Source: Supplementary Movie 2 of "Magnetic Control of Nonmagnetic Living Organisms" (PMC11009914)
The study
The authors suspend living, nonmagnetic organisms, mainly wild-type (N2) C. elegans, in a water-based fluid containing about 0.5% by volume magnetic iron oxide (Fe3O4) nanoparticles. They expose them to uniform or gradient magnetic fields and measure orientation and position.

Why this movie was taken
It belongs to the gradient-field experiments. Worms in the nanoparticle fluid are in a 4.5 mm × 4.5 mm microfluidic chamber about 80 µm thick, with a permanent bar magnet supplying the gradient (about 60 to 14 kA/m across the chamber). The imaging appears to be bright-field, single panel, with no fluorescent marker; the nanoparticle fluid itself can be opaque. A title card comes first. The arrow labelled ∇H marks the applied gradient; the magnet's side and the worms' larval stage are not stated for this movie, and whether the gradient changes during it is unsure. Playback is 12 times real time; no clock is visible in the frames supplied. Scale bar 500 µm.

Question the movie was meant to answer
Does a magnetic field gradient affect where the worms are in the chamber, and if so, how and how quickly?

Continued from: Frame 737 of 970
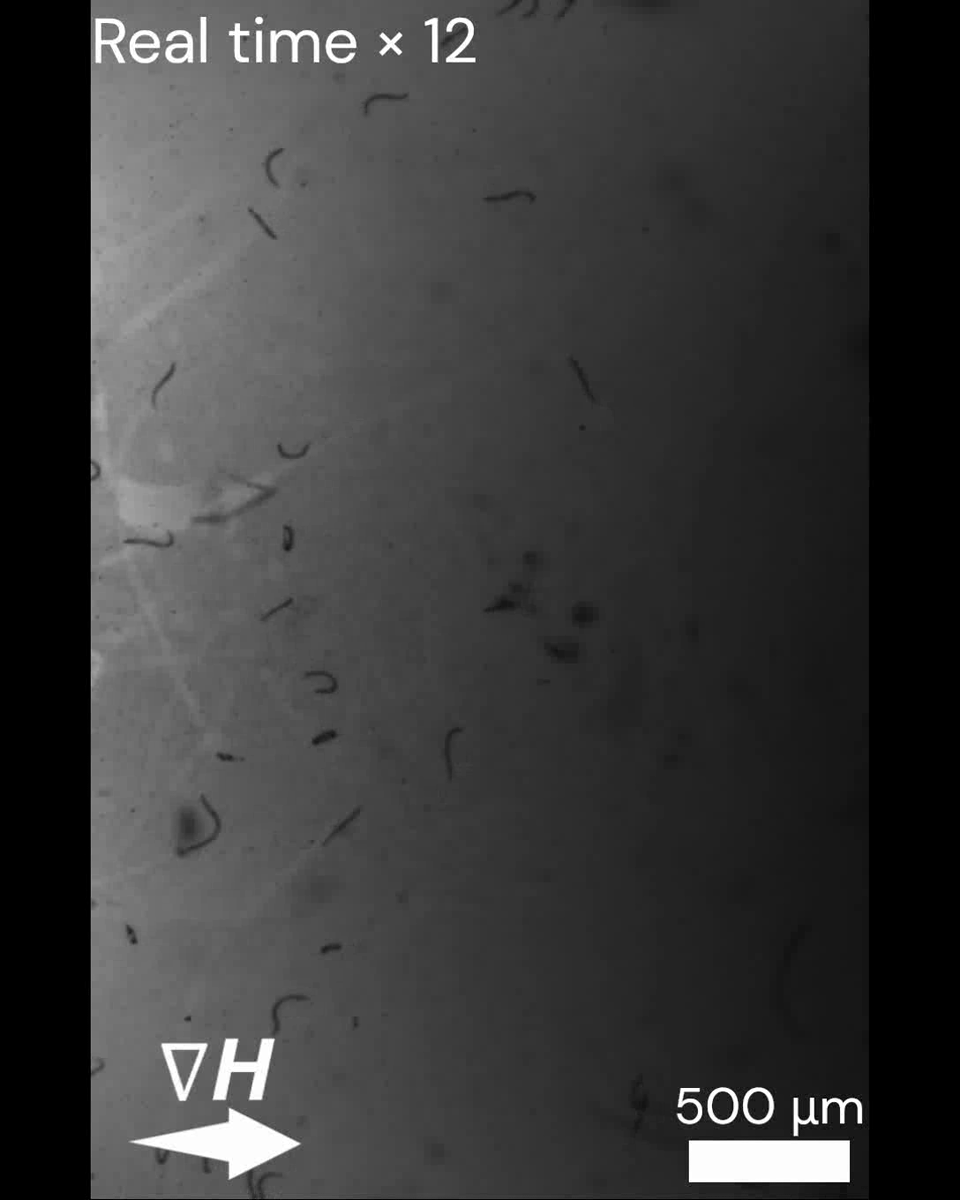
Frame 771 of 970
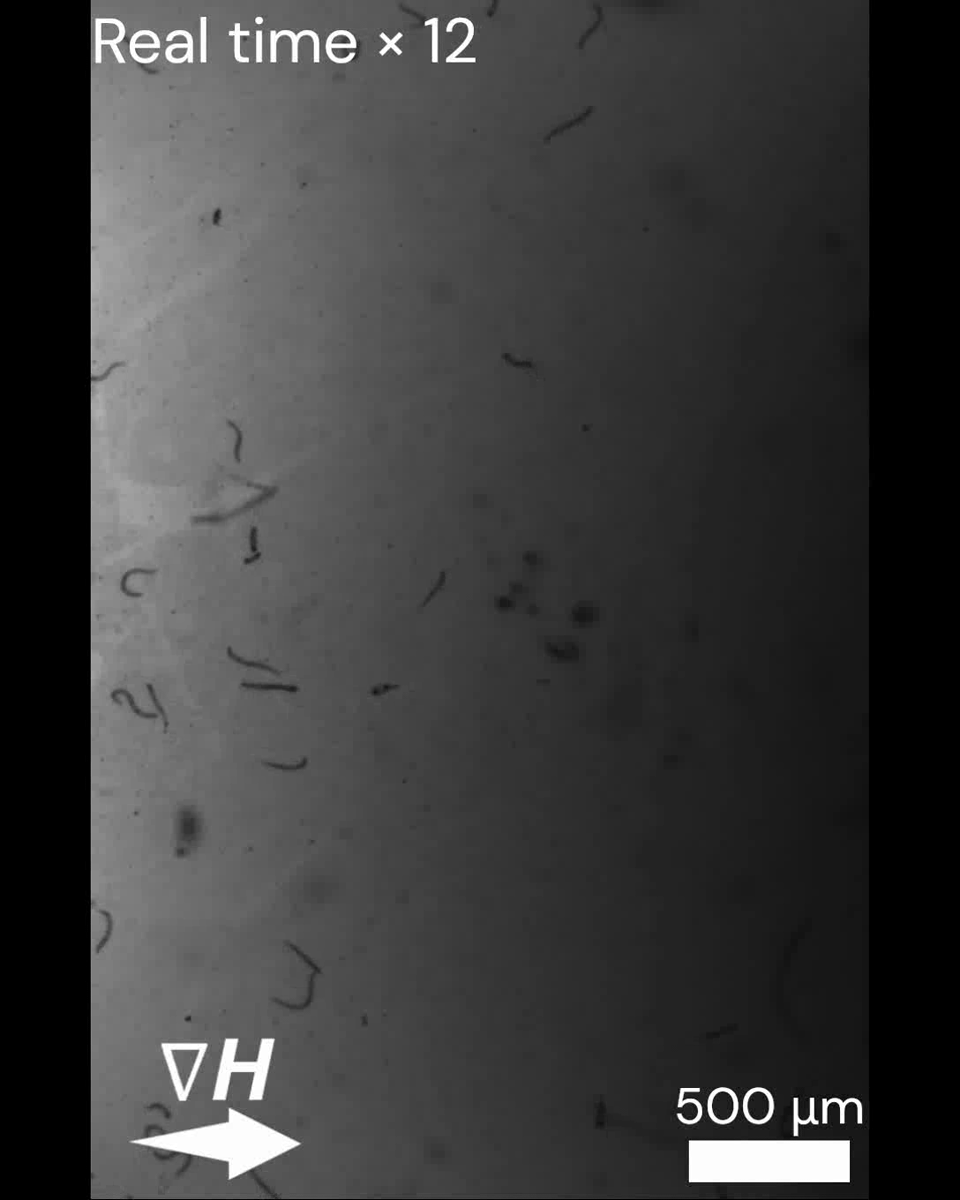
The push toward weaker field shows more clearly again, as a shared drift. Most animals that can be followed from the middle of the chamber toward the weak-field side slip about 100–200 µm against ∇H, whether straight, hooked or ringed. Slow bulk flow could still contribute, because the weak-field fluid keeps clearing over the same interval.

Three worms below mid-chamber meet and tangle, yet travel the same way, then part into separate bodies still changing shape. Contact therefore seems brief and does not stop the drift. A worm lying against the central clumps comes free and moves about 200 µm toward weaker field, quickly at first, while the clumps stay put. The animal curled around the lower-left clump also leaves, tangling briefly with a neighbour as it climbs.

One worm high in the chamber goes about 280 µm up and with ∇H along its own body axis, so its propulsion probably overcomes the push.

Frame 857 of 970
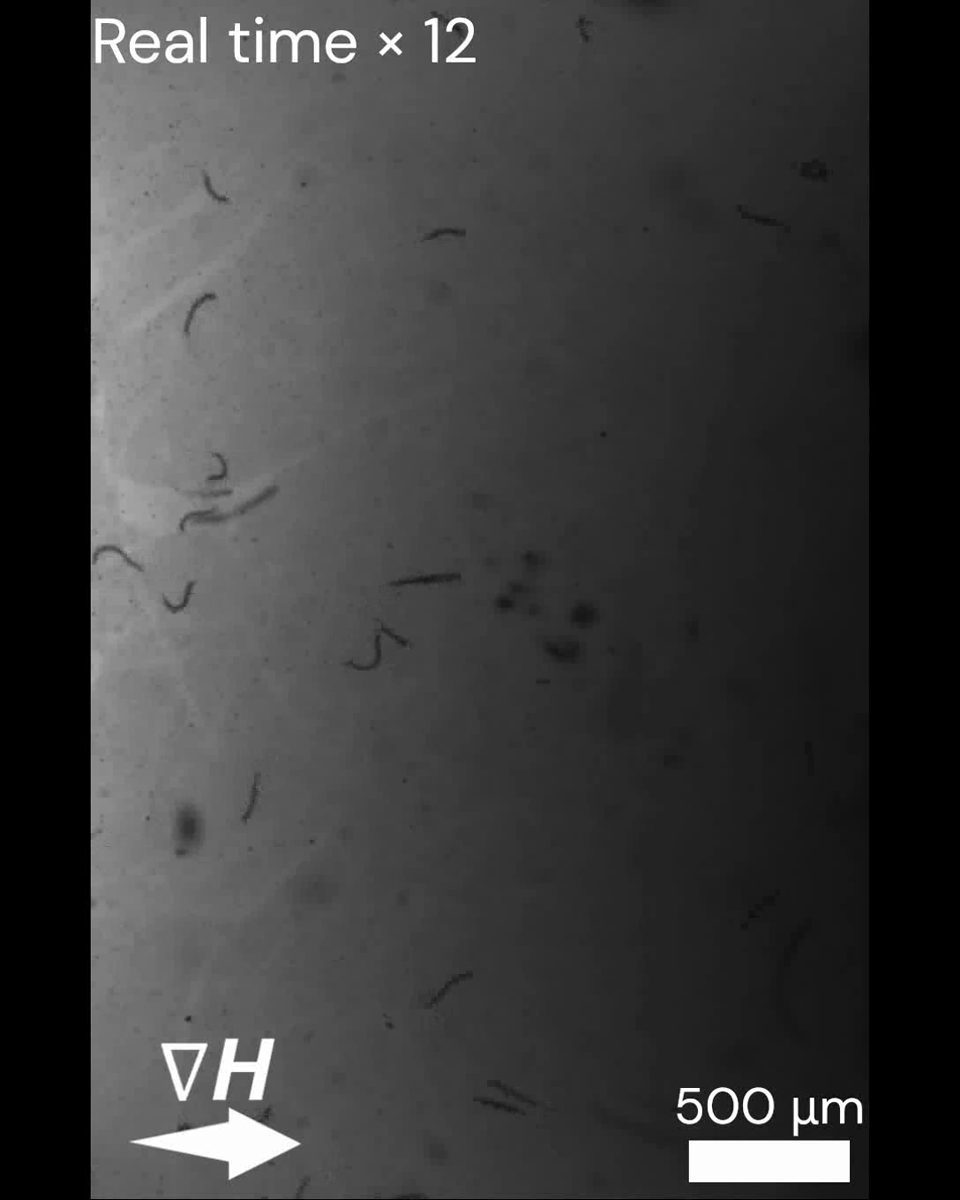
Swimming again divides the worms, and the strongest swimmers can outrun the push toward weaker field. One longer, nearly straight animal left of centre travels roughly 400 µm with ∇H while climbing toward the central clumps, mostly holding its body close to its direction of travel, as expected for self-propulsion. The worm just left of those clumps drifts about 240 µm the opposite way, coiling and opening, until the two cross. Simple bulk flow would not separate such close neighbours. Higher up, another worm climbs about 400 µm yet slips about 110–220 µm against ∇H, combining propulsion with the shared bias.

Near the weak-field edge, a compact dark body creeps against ∇H, then opens into a wavy, bending worm and moves back. It was a living, folded or tilted animal, unlike the earlier compact body that never changed its outline. A compact shape alone is therefore not enough to call a body passive; it must also stay rigid.

Two worms emerge high on the arrowhead side, so my suggestion that the arriving stream was nearly spent was premature.

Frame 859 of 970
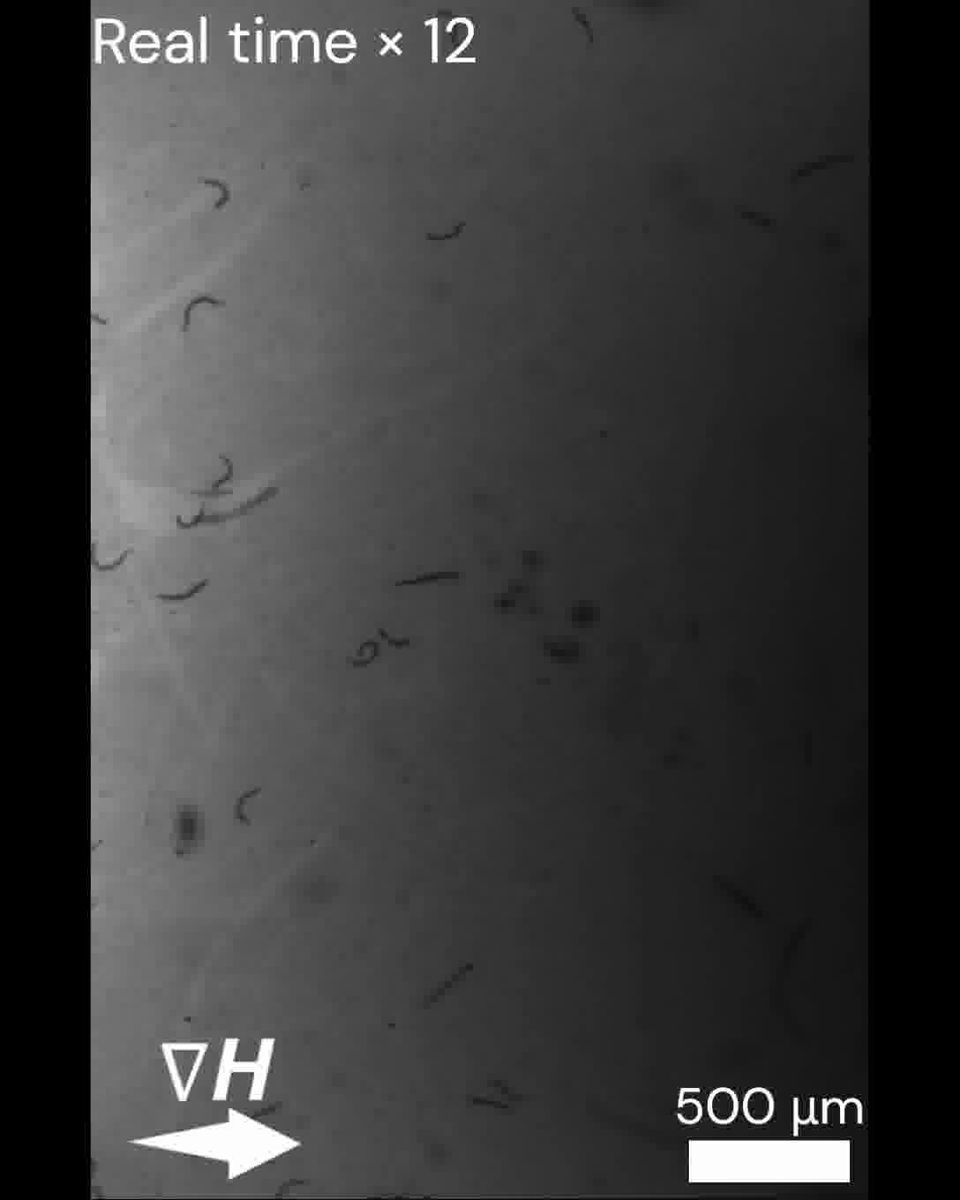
Over this very short interval the worms do little but swim in place: whole-body bends reverse within two frames while body centres mostly move less than a fraction of a body length. At the weak-field edge an arched worm becomes a U. One high in mid-chamber turns from an arch to a cup, and the animal beside the lower-left clump flips its curve. Such reversals fit dorsal and ventral muscles taking turns, so these worms remain vigorous late in the exposure. The push is probably just too slow to show in so little time.

High on the arrowhead side, a compact body opens into a long, curved worm, again showing that compactness is a posture. Left of centre, a J-shaped animal coils into a ring against its neighbour.

The longer worm near the central clumps stays almost straight and barely advances. Its bends may be shallow or seen edge-on, so straightness alone is weak evidence of strong swimming.

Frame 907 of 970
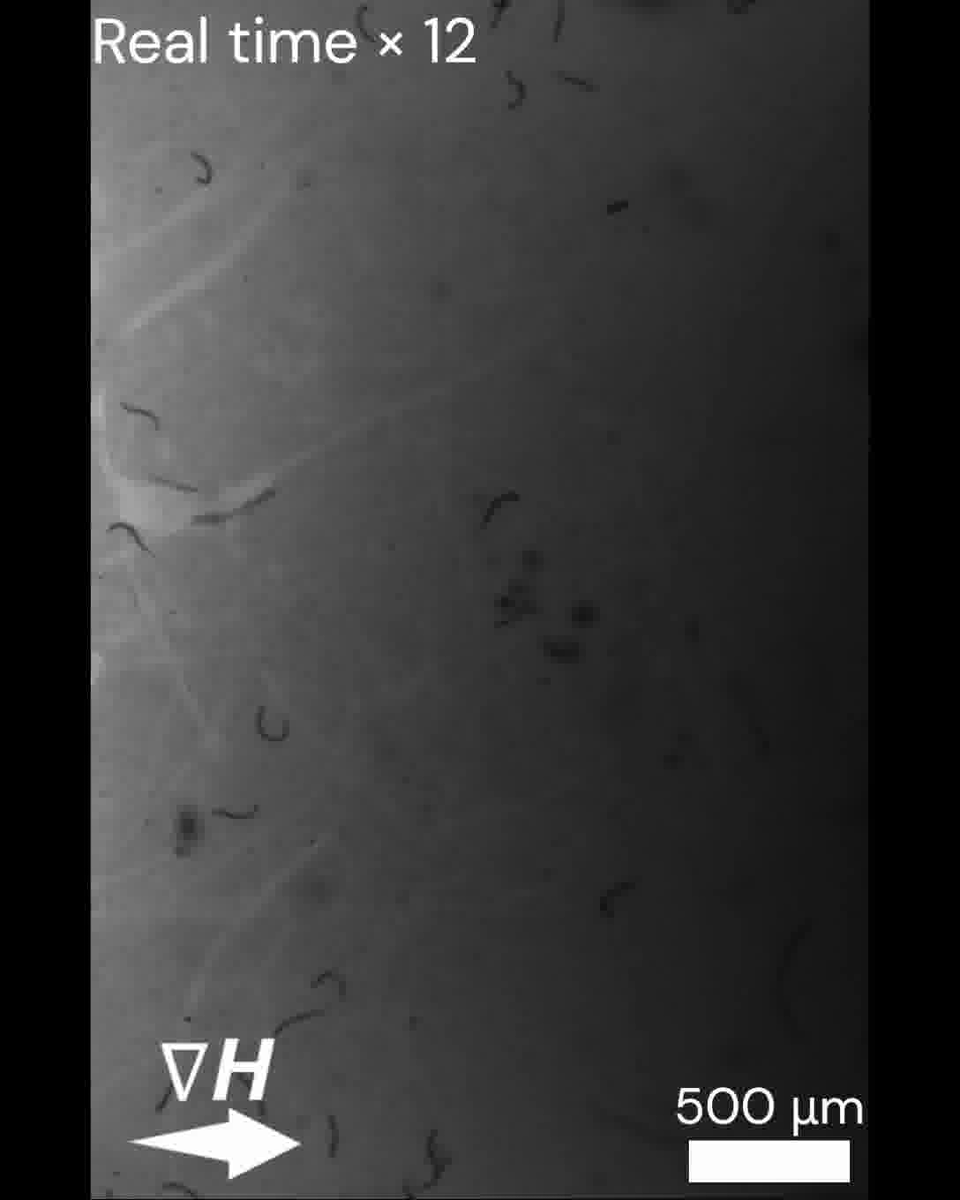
The magnetic push still shows most clearly on the arrowhead side, where two worms, one high and one low in the chamber, each drift about 400 µm against ∇H at a fairly even pace while folding from wavy bodies to short dashes. Two more low in the chamber go roughly 370 µm the same way, crossing briefly and separating. A worm near the weak-field edge slips only about 175 µm, which again fits a push that fades away from the magnet, although swimming differs between animals.

Propulsion still beats the push in some. The longer worm advances about 200 µm with ∇H while climbing past the central clumps, and a smaller neighbour below it goes about 350 µm with ∇H into those clumps. The ringed worm beside it uncoils and travels roughly 290 µm the opposite way, so one shared flow cannot explain all three. Beside the lower-left clump, another loops away and returns, ending with little net travel.

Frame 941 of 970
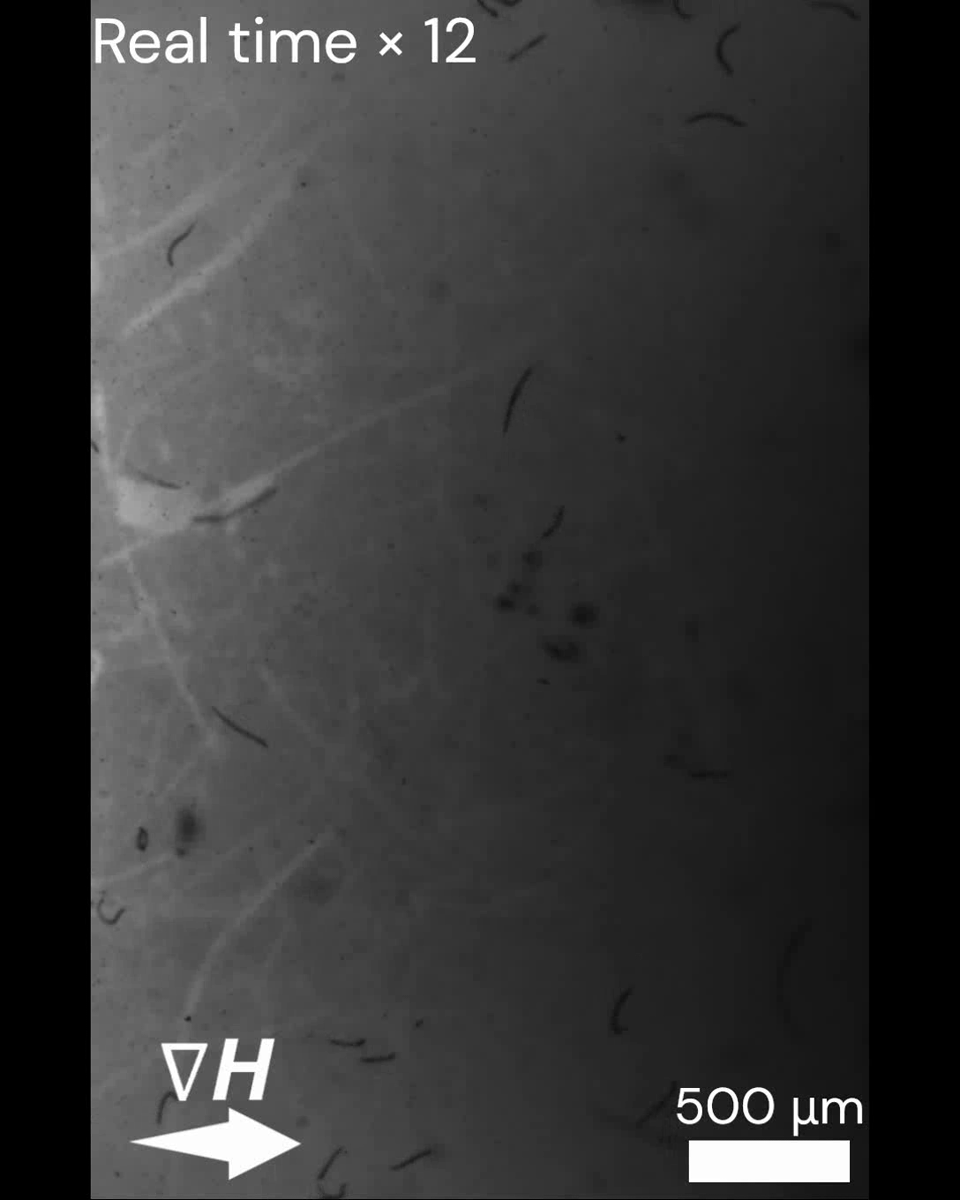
Swimming again overrides the push in some worms. Most tellingly, the high arrowhead-side animal whose drift I cited last time reverses: it opens from a dash into a wave, then goes about 300 µm with ∇H and upward, often stretched along its path. Its low counterpart swims about 350 µm down with almost no net shift along ∇H. The longer worm climbs roughly 330 µm at a steady pace, and the smaller one leaves the central clumps, climbing slightly with ∇H.

The bias still shows toward weaker field, where two worms drift out of view, so that edge of the view is not where drift ends. The worm beside the lower-left clump passes it and moves about 300 µm against ∇H without sticking. A C-shaped neighbour slips about 100 µm early, then holds place through dash, wave and straight postures.

These paths weaken my claim that worms nearer the magnet drift faster; individual swimming could explain those differences.

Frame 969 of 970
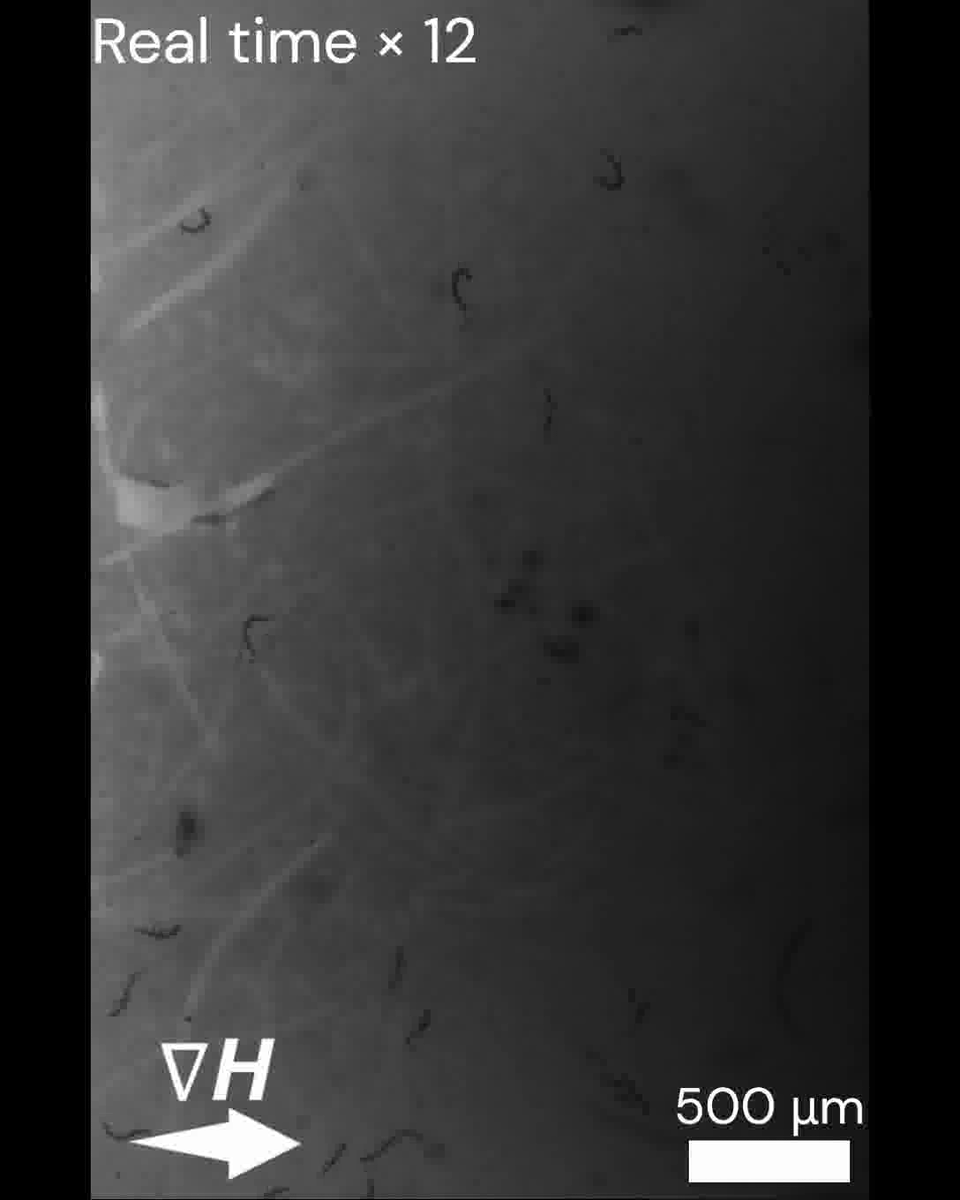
The last interval is dominated by individual swimming: the worms no longer show a clear shared drift along ∇H, although single animals still slip toward weaker field. Two animals high on the arrowhead side meet, tangle and part: one then drifts roughly 270 µm against ∇H, while the other heads down and slightly with it, so propulsion probably sets at least one path. The longer worm, which had been gaining ground with ∇H, keeps climbing about 340 µm but now slips about 175 µm against it, so its resistance was again temporary. The smaller worm climbs as far with almost no slip, and a crossing pair low in the chamber separates and moves slightly with ∇H.

The weak-field fluid is darkening again, as it did earlier, so the nanoparticle fluid never became steady. Worms still flex through rings, hooks and waves, so this exposure has not visibly paralysed them. Across the movie, the clearest response is the early group drift against ∇H; later, swimming blurs it. No final gathering is visible, as the weak-field wall may lie out of view. Rigid debris that drifted with the early group makes pure swimming or steering unlikely, but some bulk flow is not excluded.

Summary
The *C. elegans*, about 200 µm long and many of them probably L1 larvae (hatchlings are about 0.2 mm [PMC10939432]), swim by bending their bodies, presumably as dorsal and ventral muscles alternate. In the nanoparticle fluid each nearly nonmagnetic body should also be pushed toward weaker field, against viscous drag. Before the ∇H arrow (frames 127–239), worms scattered, some travelling about 1 mm and others bending almost in place. When the arrow appeared (241–247), many jumped briefly along it, probably with disturbed fluid, then moved in mixed directions (259). From about 261 nearly all worms in view turned together and drifted against ∇H at about 7–8 µm per frame, while groups entered from the arrowhead side. The drift slowed to about 3–5 µm per frame by 381–503, with leading parts moving roughly 0.7–1 mm in each interval. From 559 a weaker, fluctuating bias continued, some worms tangled briefly, and swimming produced opposing paths; by 941–969 no shared drift was clear. Worms still bent at the end, so neither fluid nor field had visibly paralysed them.

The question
Yes, at least at first. The gradient shifts the worms: all of about twenty followed over 259–381 ended nearer the weak-field side, by about 0.6 mm, whereas before the arrow their trips were mixed, with a slight excess the other way. This fits negative magnetophoresis if ∇H points toward stronger field, as is conventional. The response starts within about 20 frames of the arrow. If the file plays at 24–30 frames per second, which is my assumption, that is about 8–10 s of real time, with an early drift of roughly 15–20 µm/s. Rigid debris supports a passive push: a compact body drifted nearly as fast as the worms, a smaller fragment more slowly, and a tiny speck crept the other way, which one uniform current would not produce. Later, some worms move with ∇H (857–941), so the push biases position without fixing it. The view covers only part of the chamber, no final gathering is seen, and some bulk flow is not excluded.

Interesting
First, some worms travel with ∇H while close neighbours drift against it (737, 857, 907). Stronger or more persistent swimming could overcome the push, though the gains were often temporary. I am fairly sure of the opposing paths, less of the cause. Comparing live, immobilised and *unc* mutant worms of matched size, with tracer beads, would separate propulsion, push and flow.

Second, the worms drift without lining up: straight bodies lie at all angles to ∇H, whereas in the authors' uniform-field movie straight worms turn along the field. Rings and short dashes are also about as common before the arrow as at 711–770. The field here may not point along ∇H, or the worms' bending may hide a weak torque. I am moderately confident that no alignment with ∇H is visible. Mapping the field direction in the chamber and tracking posture with the field on and off would test this.

Third, the weak-field fluid darkens twice, over about 540–650 and again after 860, and clears between, while bright patches and lines within it barely dim. Absorbing nanoparticle fluid probably flows or spreads back, which might weaken or blur the drift; a moved magnet could also cause it. I am confident of the darkening, not of its cause. Imaging particle concentration, with neutral tracers and a fixed magnet, would test this.

